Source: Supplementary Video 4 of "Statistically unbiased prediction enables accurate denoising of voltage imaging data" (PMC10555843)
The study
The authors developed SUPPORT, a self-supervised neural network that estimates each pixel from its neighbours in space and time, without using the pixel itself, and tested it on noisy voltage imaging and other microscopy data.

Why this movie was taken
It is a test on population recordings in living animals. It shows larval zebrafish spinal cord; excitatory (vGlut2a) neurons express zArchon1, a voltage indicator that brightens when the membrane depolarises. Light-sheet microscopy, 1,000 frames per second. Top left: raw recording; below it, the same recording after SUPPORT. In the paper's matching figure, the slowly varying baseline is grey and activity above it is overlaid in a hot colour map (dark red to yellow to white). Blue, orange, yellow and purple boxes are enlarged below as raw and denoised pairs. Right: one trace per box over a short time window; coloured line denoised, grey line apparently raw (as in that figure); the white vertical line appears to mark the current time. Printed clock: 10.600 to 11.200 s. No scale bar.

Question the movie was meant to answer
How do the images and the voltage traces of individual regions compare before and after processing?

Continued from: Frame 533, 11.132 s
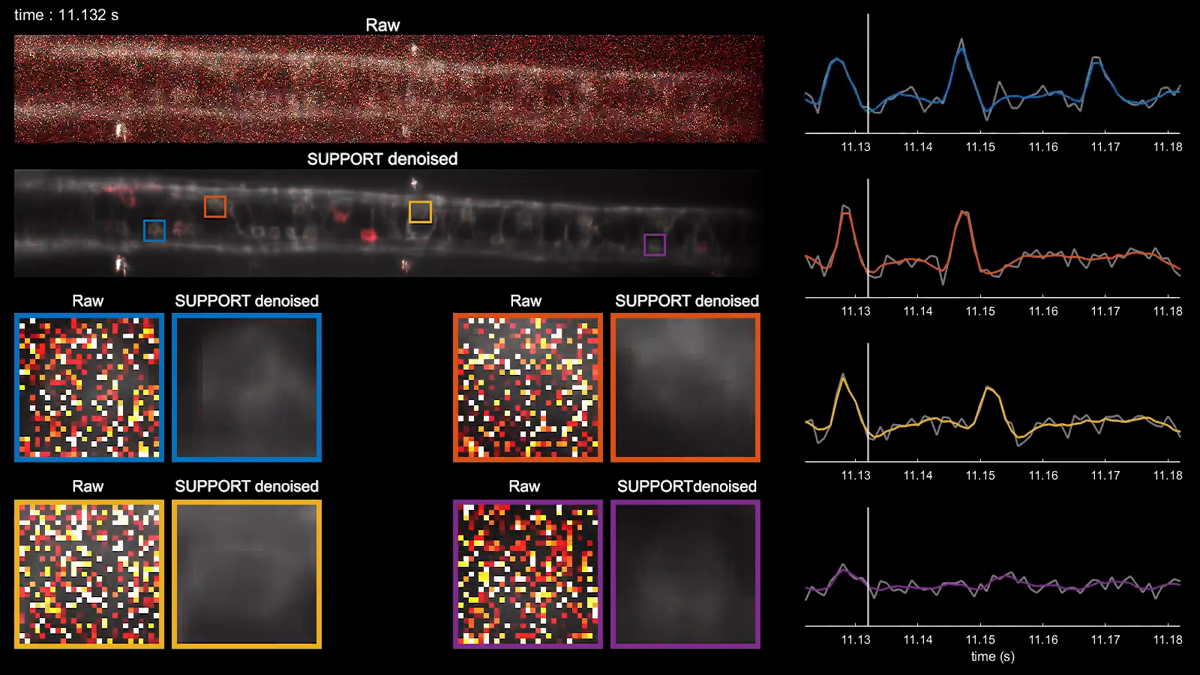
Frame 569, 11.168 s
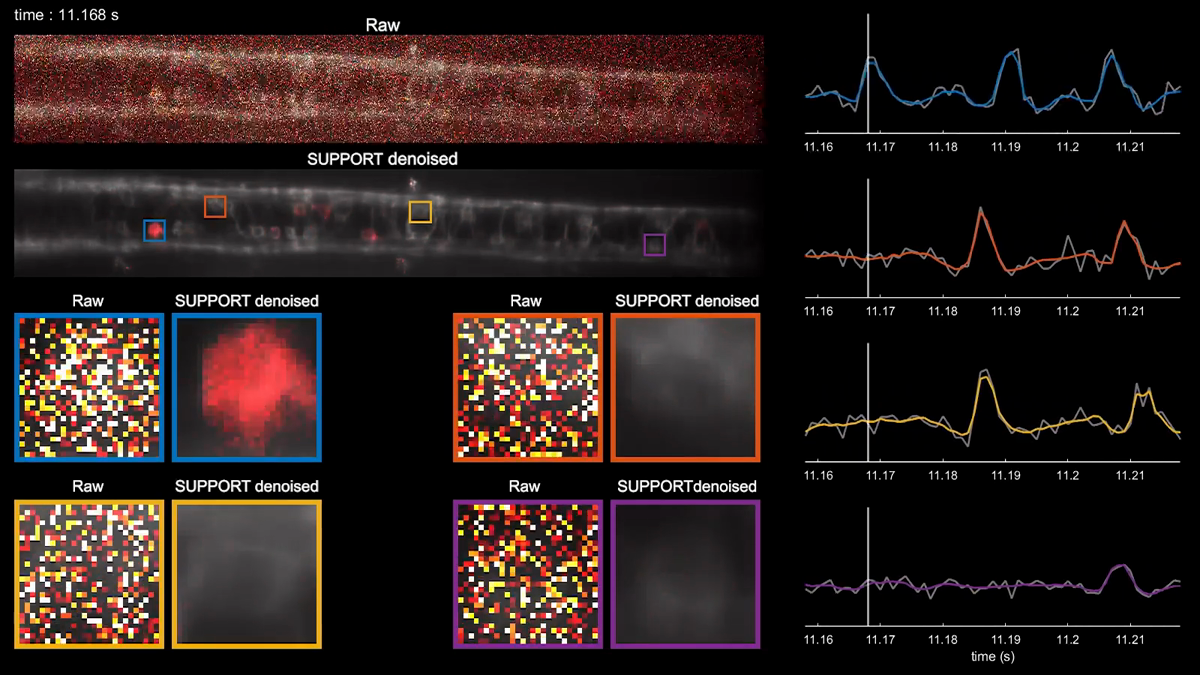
The excitatory network fires one more joint event and then thins out, with blue keeping its pace while orange and yellow drop out. Few cells are active at 11.138 and 11.144 s. Between 11.146 and 11.152 s about nine followed neurons fire: blue and orange peak together at 11.147 s, with cells headward of blue and tailward of yellow, and yellow's soma is lit by 11.150 s. Only scattered cells are active after that, including a brief small group at 11.160 s. Blue depolarises across its whole soma at 11.168 s, 21 ms after its last spike, while the other three boxed cells stay at rest. Orange shows no hump then, so its input was probably absent, too weak to detect or cancelled by unlabelled inhibitory neurons.

The neuron just tailward of blue fires about 2 ms after blue's 11.147 s spike, but at 11.164 to 11.166 s it fires before blue's. It had mostly followed blue in the previous cycles. The reversal argues against blue simply driving it; an input reaching both cells, or mutual excitation, fits better.

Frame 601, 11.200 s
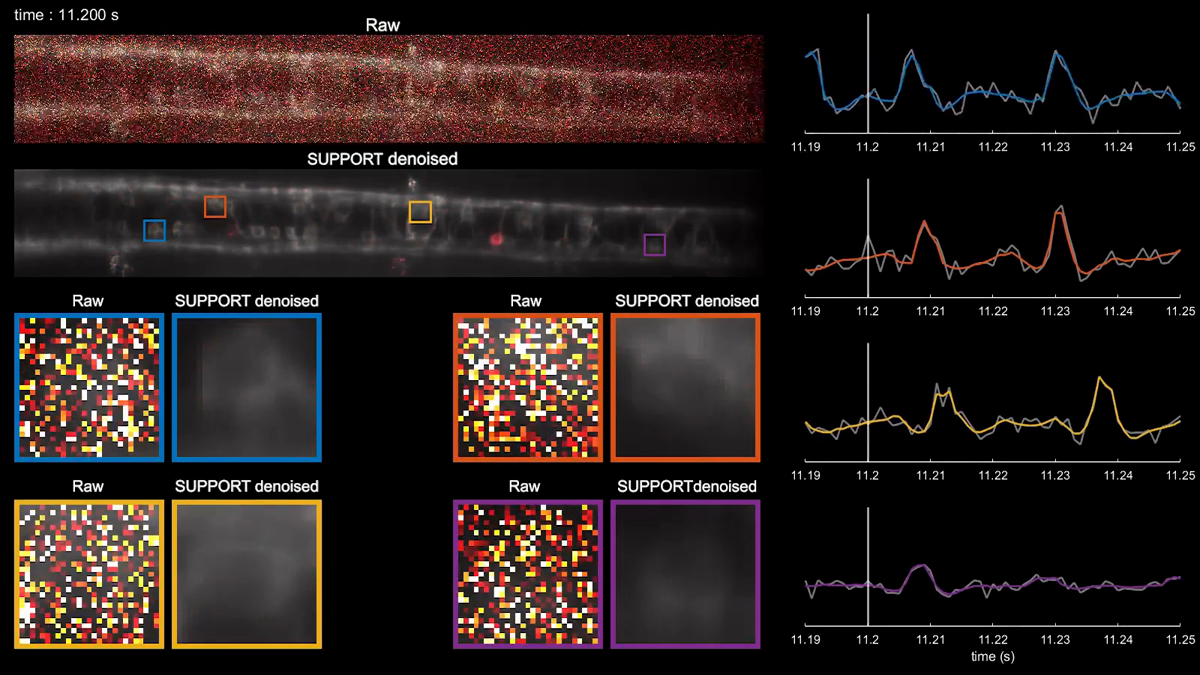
The excitatory network breaks its lull with another volley, this time starting tailward. Almost nothing is active from 11.170 to 11.178 s. Neurons between yellow and purple fire at 11.182 to 11.184 s. Orange and yellow then depolarise across their somata at 11.186 to 11.188 s with cells around blue, while purple stays at rest. In all, about 16 of the 22 followed neurons fire between 11.180 and 11.193 s. This headward order opposes the rough tailward one at 11.078 s, so volleys do not all travel one way.

Orange's spike ends a 39 ms gap, about twice its previous 19 ms interval, again suggesting a skipped cycle.

The neuron just tailward of blue is lit at 11.188 s, before blue's 11.191 s peak, so it leads blue for a second cycle. The two keep firing within a few milliseconds of each other, with the order drifting.

By 11.200 s the boxed cells are at rest and one neuron between yellow and purple is active. Orange's raw trace jumps briefly near 11.200 s, but its denoised trace and soma show nothing: probably photon noise, though a lost brief depolarisation cannot be excluded.

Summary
Glutamate-releasing vGlut2a neurons excite motor neurons and one another, as known from other work; here zArchon1 reports their membrane voltage. The cord is silent at 10.600 s and wakes from about 10.614 s. Orange spikes at 10.634 s, yellow at 10.644 s and blue near 10.650 s, and then these three fire repeatedly, mostly every 15 to 30 ms, each spike lasting a few milliseconds. Purple shows smaller rises of similar duration, strongest at 10.685 to 10.750 s and 11.056 to 11.128 s. It may be a dimly labelled spiking cell.

Broad volleys alternate with sparse firing and near silence. The largest, near 10.685 s, includes 19 of 22 neurons that can be followed; others come near 10.748, 10.889, 10.943, 11.107 and 11.187 s. Lulls occur at 10.956, 11.010 to 11.016 and 11.172 s. Typical intervals lengthen from about 19 to 25 ms after 10.800 s and shorten slightly near the end. The population fires together more than independent neurons would, but the boxed cells mostly coincide no more than by chance. Shared drive or mutual excitation, joined irregularly by each cell, is the most likely explanation. In published recordings, some glutamatergic spinal neurons oscillate with fictive swimming while others spike without oscillating (PMC13016137). Swimming itself was not recorded.

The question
The movie answers this clearly for appearance and partly for accuracy. Raw images scatter apparent activity everywhere, so the resting cells at 10.600 s and blue's spike at 11.050 s are hard to tell apart; after denoising, the former show only baseline and the latter fills a soma-sized patch. Unboxed neurons and even fine processes also become visible (10.620, 10.752, 10.912 s).

The traces change less. Large spikes are already clear in raw; denoising keeps their timing and about 90% of their height while shrinking baseline fluctuations. Purple's small peaks lose more, about a quarter, and its first a third. The dips around spikes, including one before each spike, are present in raw too, so denoising did not create them. In the study's companion recording with an electrode, denoised peaks accompany the electrode spikes; this movie has no electrode, so it cannot show whether removed fluctuations, such as orange's near 11.200 s, were noise.

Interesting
1. Neurons skip cycles. Yellow is silent from 11.024 to 11.075 s while blue spikes at 11.050 s, and orange twice pauses for 39 ms. Input may stay below threshold or be cancelled by inhibition. The gaps are certain, the cause is not. Patch-clamp recording of synaptic currents during imaging would separate these.

2. Volleys span the imaged cord, with tailward cells lagging headward ones by only about 1 to 3 ms on average, although single volleys vary. Cells near the two bright bands tend to fire together, not alternately. In other work, motor bursts progress tailward and alternate between sides (PMC4183566), so either the bands are not left and right or this activity is not ordinary swimming. Confidence in the joint firing is high, in the tailward lag moderate. Imaging with motor nerve recording on both sides would test this.

3. Some neighbours are linked more tightly than the boxed cells. The neuron just tailward of blue fires within 5 ms of 21 of blue's 26 spikes, where about 13 would be expected by chance, sometimes first (11.166, 11.188 s) and sometimes second (11.092 s). The neuron across from yellow, whose processes loop round yellow, behaves similarly. Common input or mutual coupling fits better than one cell driving the other; confidence is moderate. Paired recording, or stimulating one cell, would test it.

